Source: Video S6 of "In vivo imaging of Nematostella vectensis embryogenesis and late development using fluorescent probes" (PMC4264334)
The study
The authors inject mRNA for fluorescent probes into eggs of the sea anemone Nematostella vectensis and film the living embryos, to test the probes as markers of the cytoskeleton, nuclei and cell shape during development.

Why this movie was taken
It belongs to the part testing one probe as a marker of cell shape and movement in whole multicellular embryos. A single live early embryo, with no experimental treatment apart from the injection, expresses Lifeact-mTurquoise2 (cyan), a small peptide fused to a fluorescent protein that binds filamentous actin. F-actin is found in microvilli (small protrusions of the cell surface) and at cell boundaries. Early embryos contain much yolk, which limits imaging deep inside. Confocal fluorescence, one channel, one panel; 16 frames. Stills in the paper from this series are labelled over 12 min, but the paper does not state the movie's frame interval or whether it covers exactly that period. Exact cell stage, scale and whether frames are single planes are not stated; no clock or scale bar is visible in the first and last frames.

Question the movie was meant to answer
Can the probe be used to follow cells in a living early embryo, and do the cells' shapes, positions and contacts change over time?

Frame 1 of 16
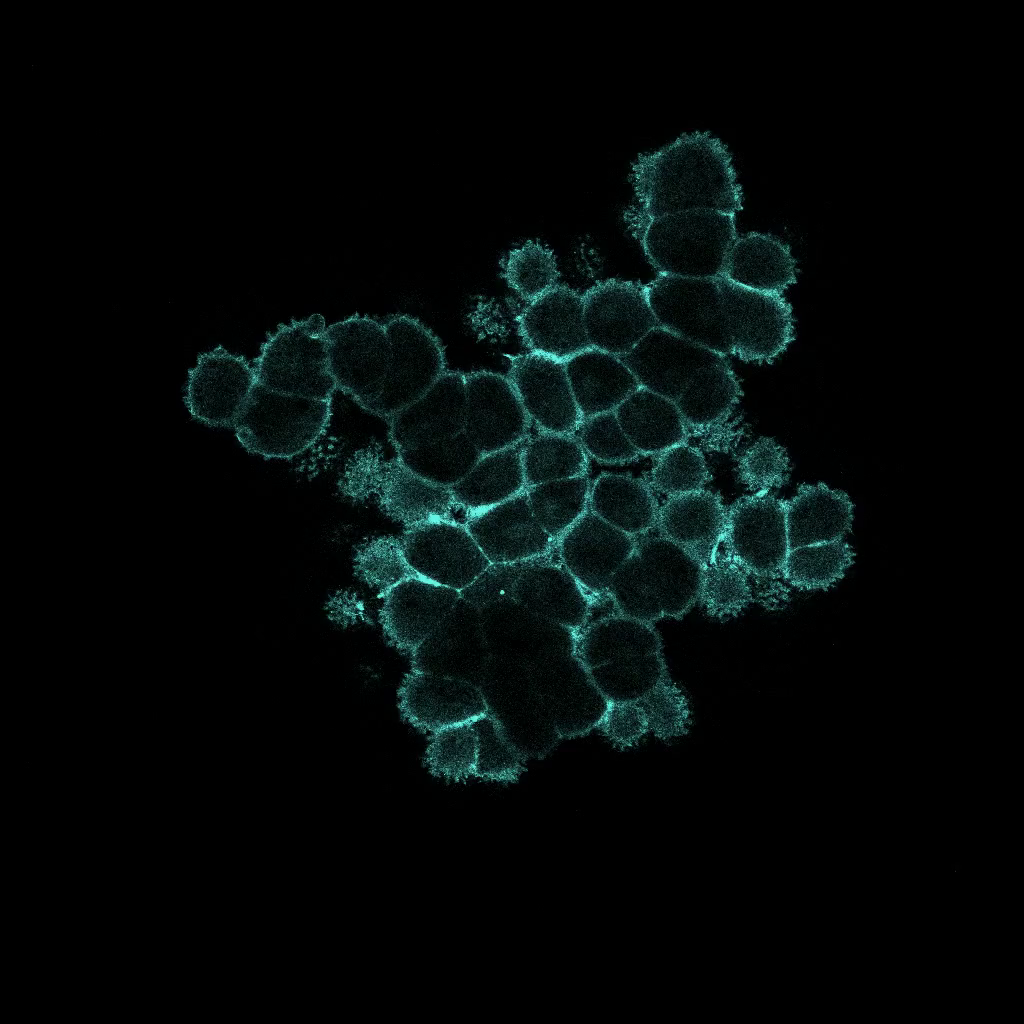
This is a living *Nematostella* embryo in cleavage, when the egg's stored cytoplasm and yolk are divided into smaller cells with little or no growth. Each blastomere is held in shape by a cortex of actin and myosin under its membrane. Cortical tension rounds the cell, adhesion flattens it against its neighbours, and a contractile actin ring splits it at division. Cleavage in this species is known to be irregular, and embryos can alternate between loose and compact forms as the cell cycle turns, so a lobed outline need not mean damage.

Lifeact-mTurquoise2 reports F-actin, and the movie asks whether it can be used to follow cells as their shapes and contacts change. At present the cells are loosely assembled: inner ones press into polygons with gaps still open between some of them, while outer ones bulge in rounded lobes. Free surfaces carry a fringe of actin-rich microvilli, whereas contacts are smooth, and the strongest signal lies along some contacts and junctions. Yolky interiors stay dark. Several neighbours share a straight, thin boundary within one rounded outline, and a few boundaries are faint or incomplete; these are probably recently divided or dividing sisters, though an oblique optical section could look similar.

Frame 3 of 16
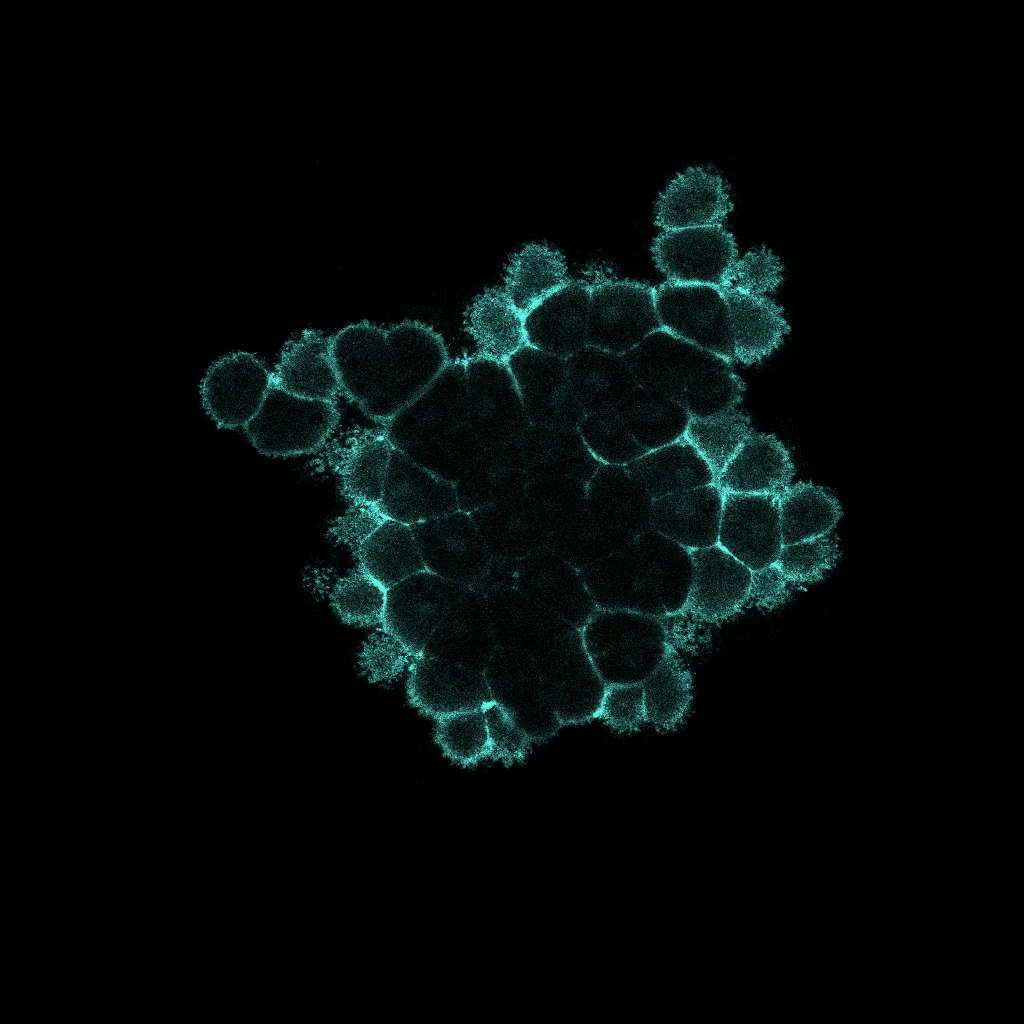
The blastomeres are packing together, as expected if the embryo is entering a compact phase. Between the right-hand cells, open gaps narrow and then become tight, actin-lined contacts meeting at sharp junctions, while the outlying lobes draw slightly toward the main mass. Cortical tension and adhesion pulling cells into fuller contact would probably do this. Faint pale round areas also appear inside several central cells that showed almost none before, probably nuclei re-forming after a division.

The optical section has also changed relative to the cells, so not all of this is movement. Some outer cells that showed only microvillus-covered caps now appear as full profiles, while a small cell on the upper arm does the reverse. Central boundaries fade first, then largely vanish, most likely because they lie under more yolk as the embryo thickens or the plane deepens; that is not evidence that the cells fused or lost cortical actin.

Two paired outlines, one in the upper row and a heart-shaped one on the left, lose much of their internal boundary but keep an outer notch. Since thin boundaries crossed most of both pairs in the first frame, contacts between existing sisters have probably slipped out of the section; a one-sided furrow or a regressing one cannot be excluded.

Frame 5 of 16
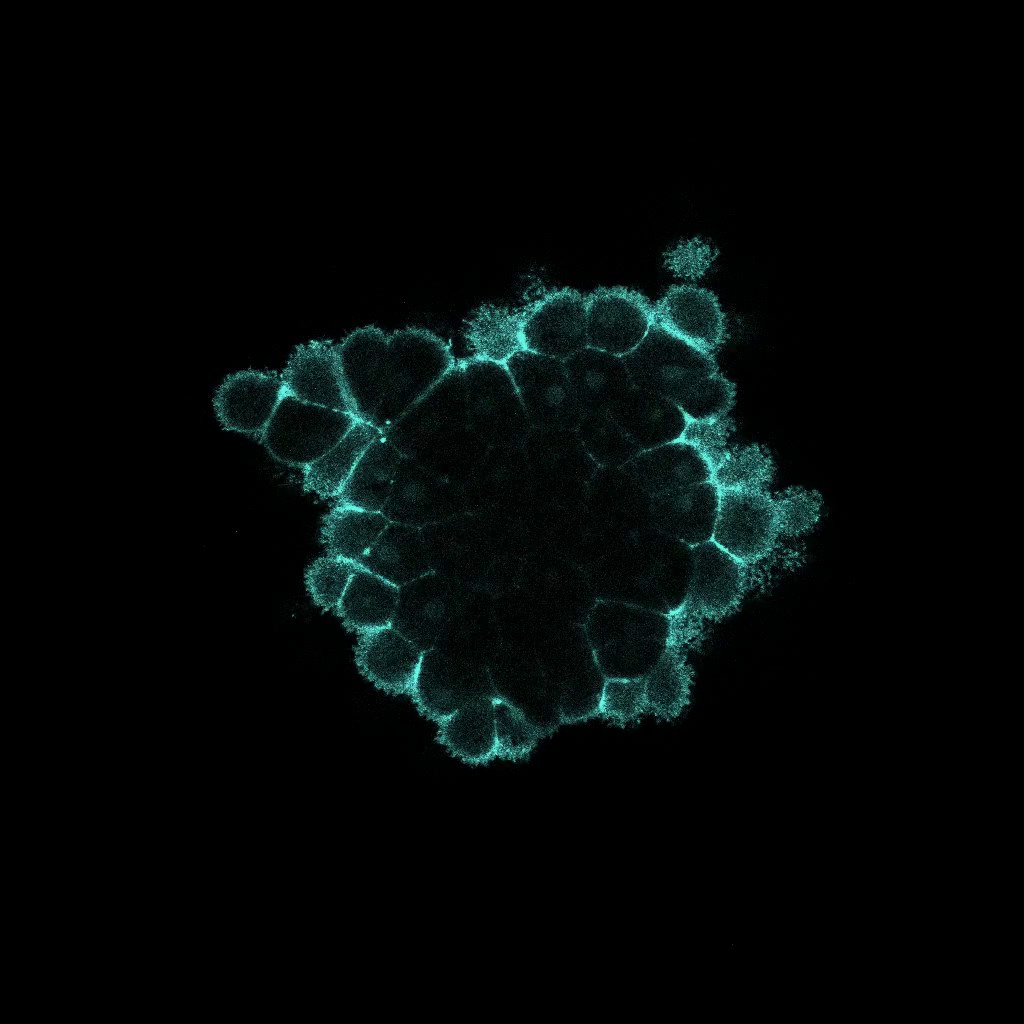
The embryo keeps compacting, most convincingly at the left arm. Its cells swing toward the flank, and the gap beside them closes into thin, actin-lined contacts, with another cell fitting into the angle between arm and body. Increased adhesion and cortical tension would probably do this.

The upper arm needs more care. Its cells leave the section in turn, the tip first and then its neighbour, now only a microvillus-covered cap. Outer cells on the right also shrink to caps while lower-left cells gain full outlines, so the embryo has probably tilted or rolled; the arm has not necessarily been pulled in.

Pale round areas are clearer inside several blastomeres, and these are very probably nuclei: in another embryo of this study, the same probe fills interphase nuclei as pale disks, and mitotic cells lose the disk and turn dark and round. These cells are therefore probably in interphase, when *Nematostella* blastomeres are known to tighten their contacts. The left-arm cells still show no clear nucleus, so they may be leaving mitosis later, as asynchronous cleavage would allow (PMC4476184), or their nuclei may lie outside the section. Two nuclei flank a faint boundary, as expected of separate sisters. The upper pair's notch looks deeper, favouring separation, whereas the heart-shaped pair on the left remains unresolved.

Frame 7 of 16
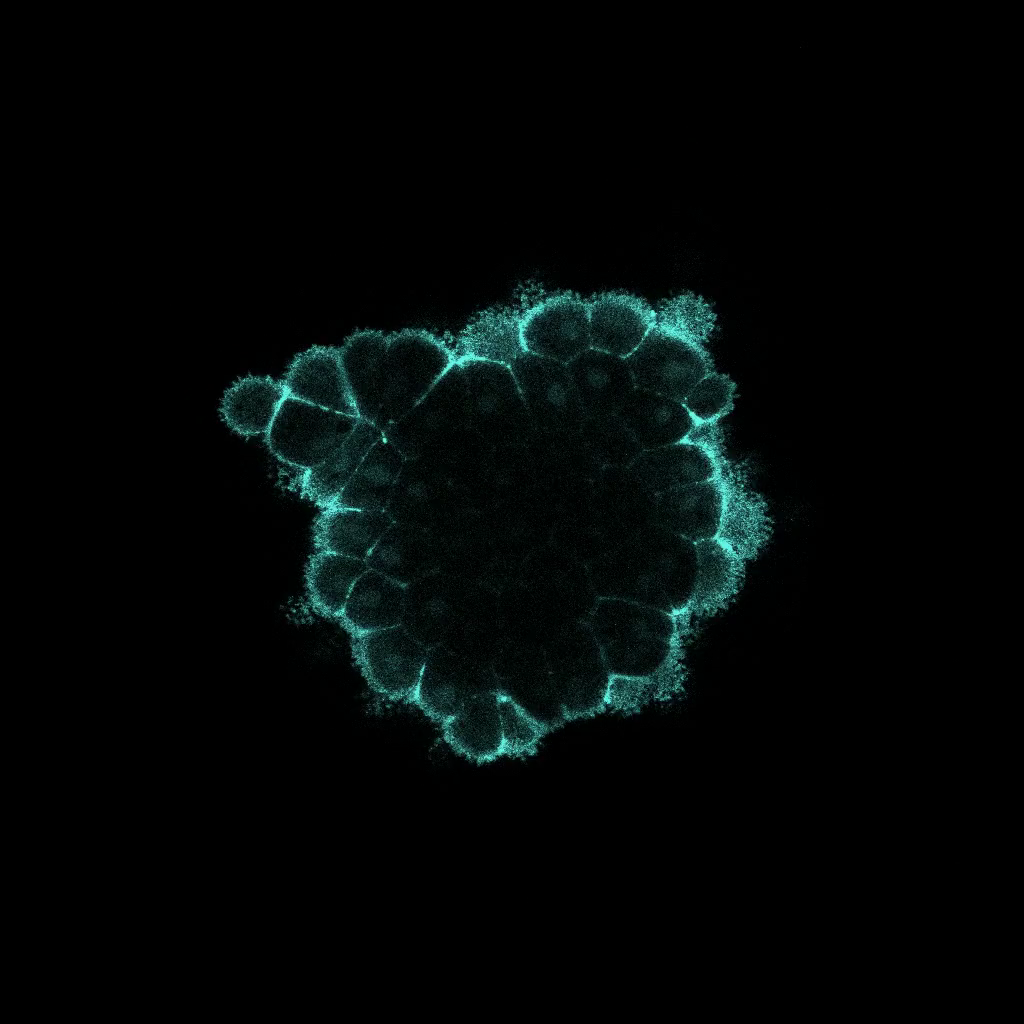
The blastomeres keep flattening against one another, continuing the compaction, though more gradually now. On the left flank, neighbours that met at a notch form thinner, straighter contacts. Above, the cleft between the heart-shaped pair and the adjacent microvillus-covered cell narrows as they come into contact. Adhesion spreading those contacts, with cortical tension resisting rounding, would probably do this.

Tilt or drift through the section explains the larger losses. The last cap of the upper arm vanishes, the cell at the arm's base becomes a cap in its turn, and right-hand outer cells shrink or disappear, while new microvillar patches appear on the lower-left side. The smoother outline therefore overstates compaction.

The upper pair now shows a clear actin-lined boundary, supporting separate sisters. On the right, a small cell also gains a boundary from its larger neighbour. A faint partition lay there in the first frame, so an existing contact has probably come back into the section, though completed cytokinesis is possible. The heart-shaped pair stays unresolved. Round, probable nuclei persist in many cells and a faint one emerges in a left-arm cell that had shown none, consistent with interphase, and none visibly divides.

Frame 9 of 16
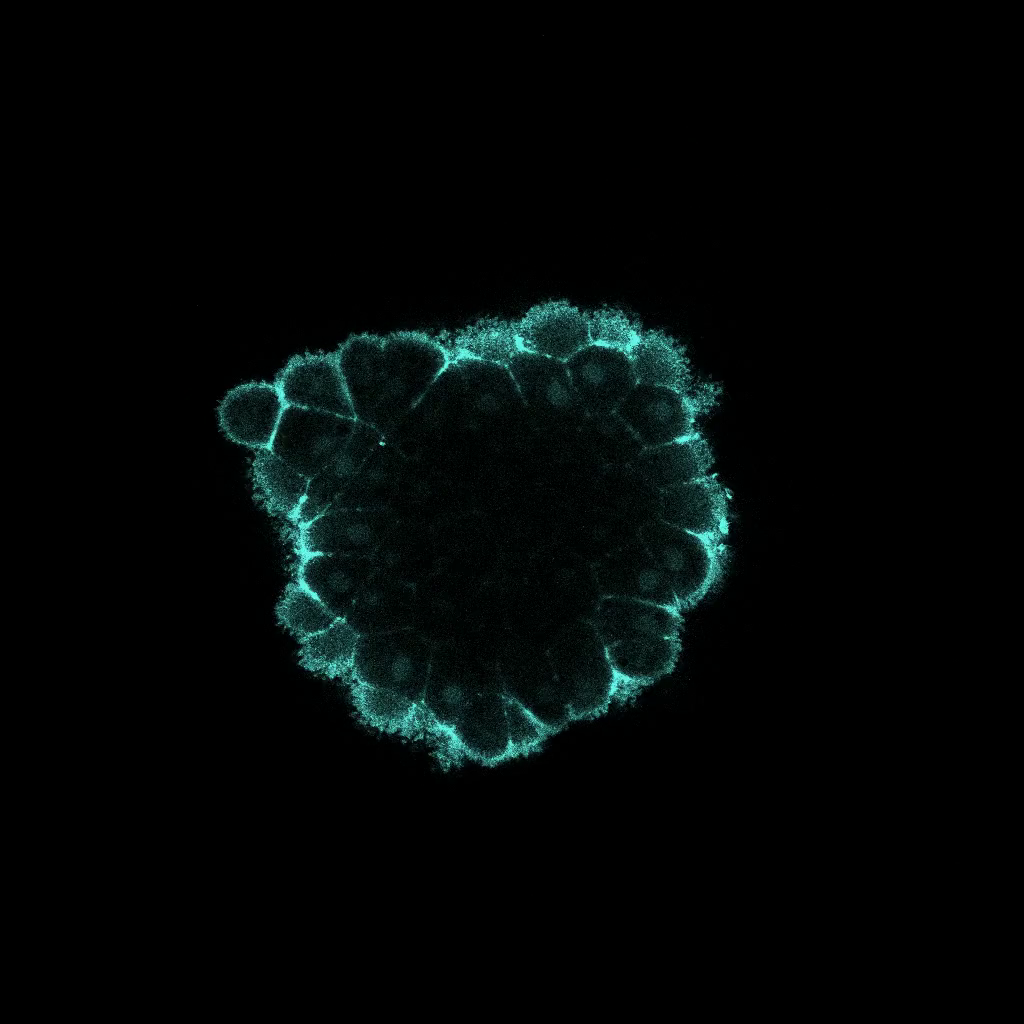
The blastomeres keep tightening into one mass, and the outline loses most of its remaining indentations, while the embryo probably tilts so that part of the change is a new section through the same packed cells. The upper pair and its right-hand neighbours shrink in turn to microvillus-covered caps, while on the lower-left side microvillar patches widen into adjoining cells with an actin-lined contact between them. Nuclei that stay in the section hardly move sideways, so the mass is not sweeping across as a whole; a tilt about an axis near the section would fit, and pure contraction would not explain the opposite changes on the two sides. A cap also fills the angle below the left arm, though it may have risen into view rather than been pulled in.

The small right-hand cell stays bounded as it leaves the section, so it was a separate cell; when it divided is unknown. Probable nuclei are clearer just beneath the surface, consistent with continuing interphase. Two lie close together within one lower-right outline with no clear boundary between them: perhaps sisters whose furrow is incomplete, or whose contact lies outside the section. The notched cell just below keeps short ingrowths on opposite sides that do not meet. The heart-shaped pair keeps its notch and remains unresolved.

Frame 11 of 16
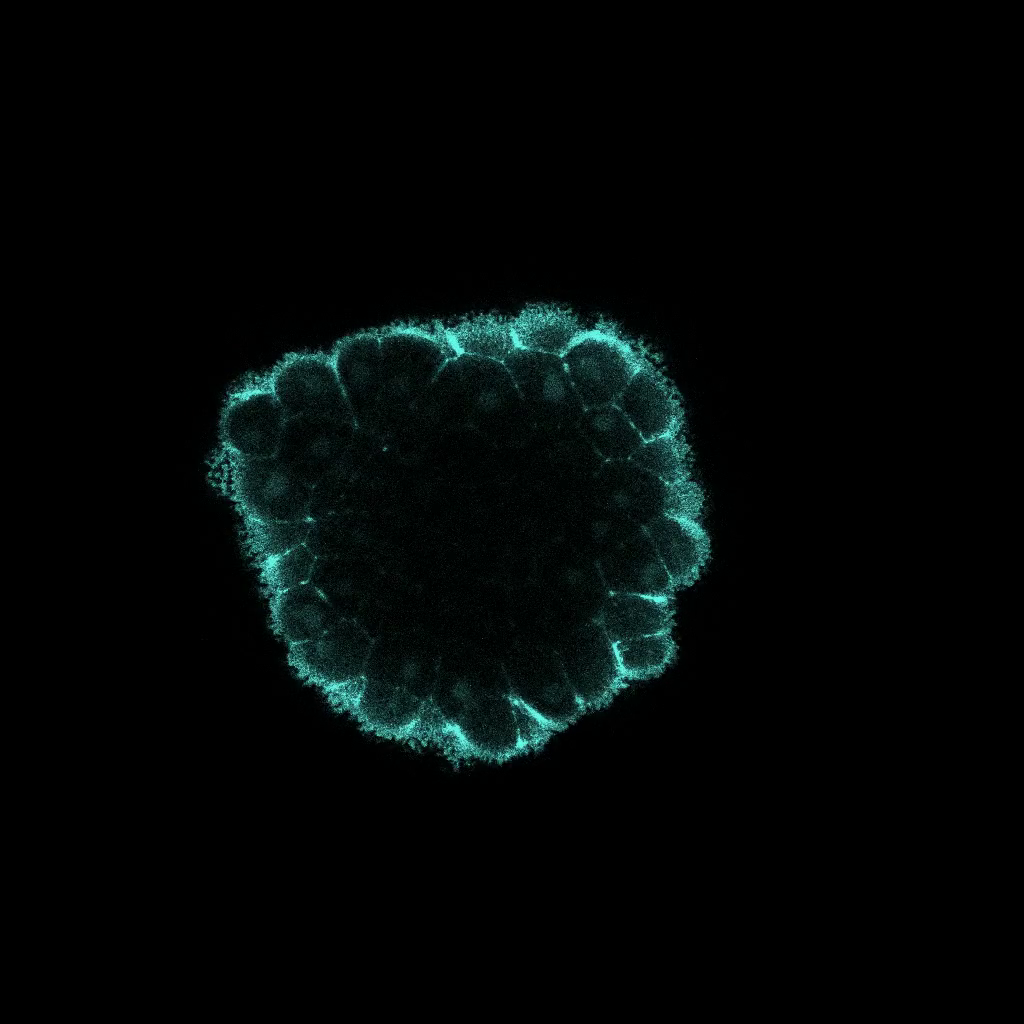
The embryo probably goes on tilting with its blastomeres tightly packed, and most newly visible cells are turning into the section. The cap below the left arm widens into a full profile with a probable nucleus, supporting the earlier guess that it rose into view. The arm's tip cell hardly moves, so the arm looks shorter mainly because cells appear around it. Lower-left caps likewise become profiles, and a small polygonal cell replaces the thick actin contacts on the flank, while upper-right outer caps shrink away.

The two close nuclei on the lower right now lie on either side of an actin-lined boundary, and the notched cell just below also shows a partition. Both pairs therefore look like separate cells, probably sisters, but furrow completion and a contact entering the section cannot be told apart. The heart-shaped pair has at most a short, faint line below its notch, with a pale nucleus now discernible on each side. Persisting nuclei still suggest interphase, with no clear division.

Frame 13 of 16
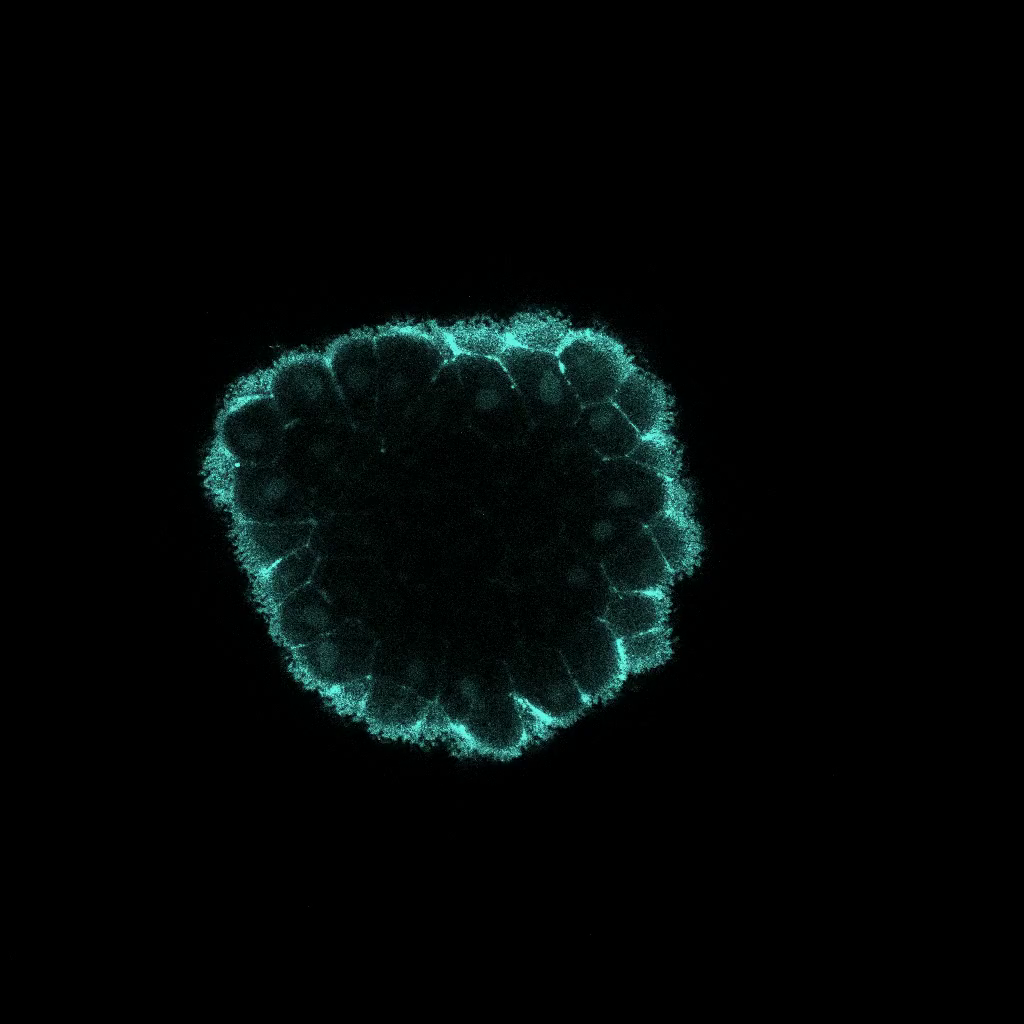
The blastomeres stay tightly joined, now forming a nearly continuous ring around a dark interior that could be yolk or an unresolved cavity, while the embryo probably keeps tilting through the section. On the right, the outermost cells lose their crisp actin rims and fill with microvillar signal as the section grazes their surfaces; the small lower-right cell becomes a cap. Opposite, below the arm's tip, a sparse patch of microvilli thickens into a cap as another cell rises into view. The outline itself scarcely changes, so these gradual, opposite changes again favour tilting over contraction.

The heart-shaped pair now has a faint boundary running inward from its notch, with a clearer nucleus on each side. This favours two separate sisters and weakens the regressing-furrow idea, although the section may simply have reached their existing contact. Nuclei become clearer beneath the upper caps and in the deeper right-hand cells. They stay rounded or oval and no cell visibly divides, so interphase probably continues, with adhesion and cortical tension holding the compact form.

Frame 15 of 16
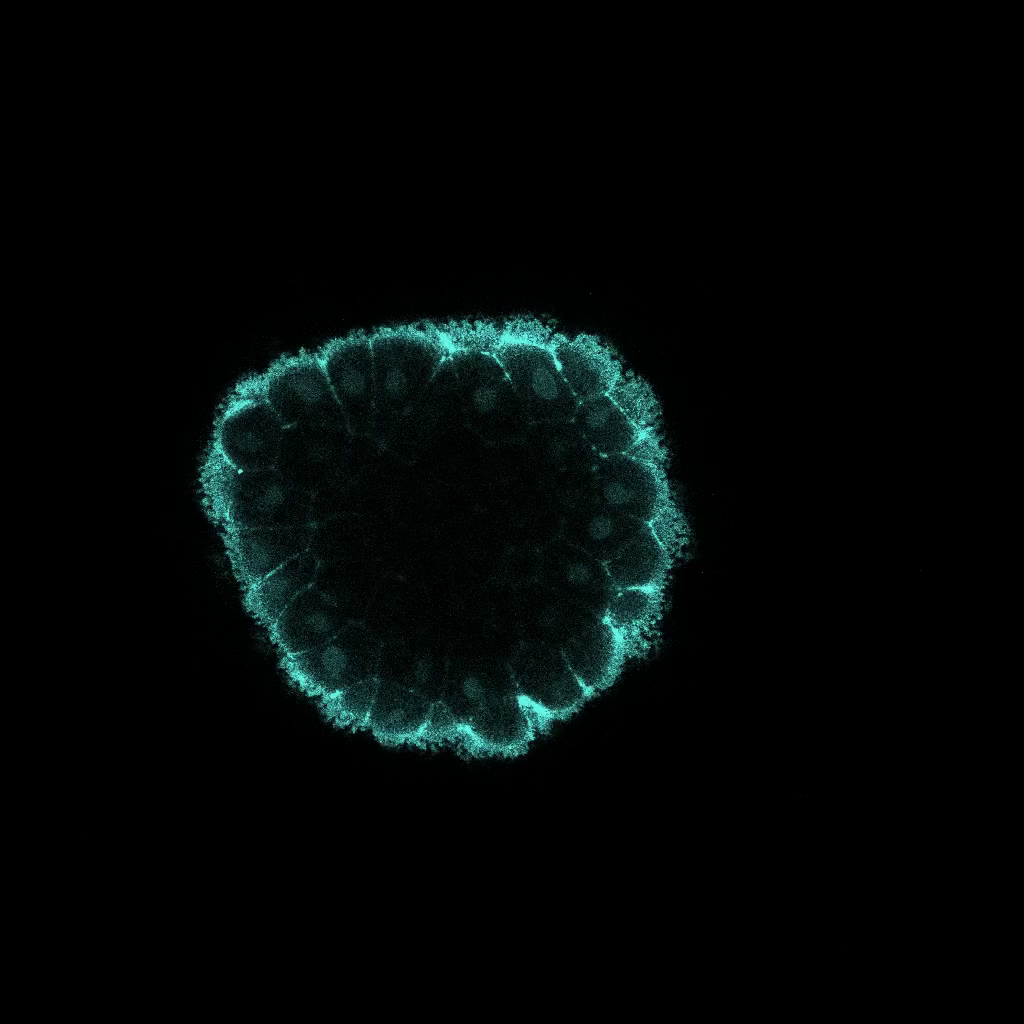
The packed blastomeres hold their contacts while the right side continues to leave the section. Two upper-right outer cells shrink, the outermost to a microvillus-covered cap. The cell midway down that flank thins to a cap, and the small lower-right cell narrows inside a microvillar collar as the cap beneath it recedes. The left side changes less, and the cap below the arm's tip has not opened into a full profile, so a slow roll or drift remains likelier than contraction.

The heart-shaped pair's boundary is now sharper, with a clear nucleus on each side, strongly supporting separate sisters. Nuclei also become more distinct along the right and lower-left flanks, probably because the section crosses more of them. They stay round or oval and no cell visibly divides, consistent with continuing interphase.

Faint boundaries extend farther inward from some outer cells, suggesting radially elongated blastomeres around the dark interior. Weak deep signal prevents deciding whether their inner ends meet yolky cells or a cavity.

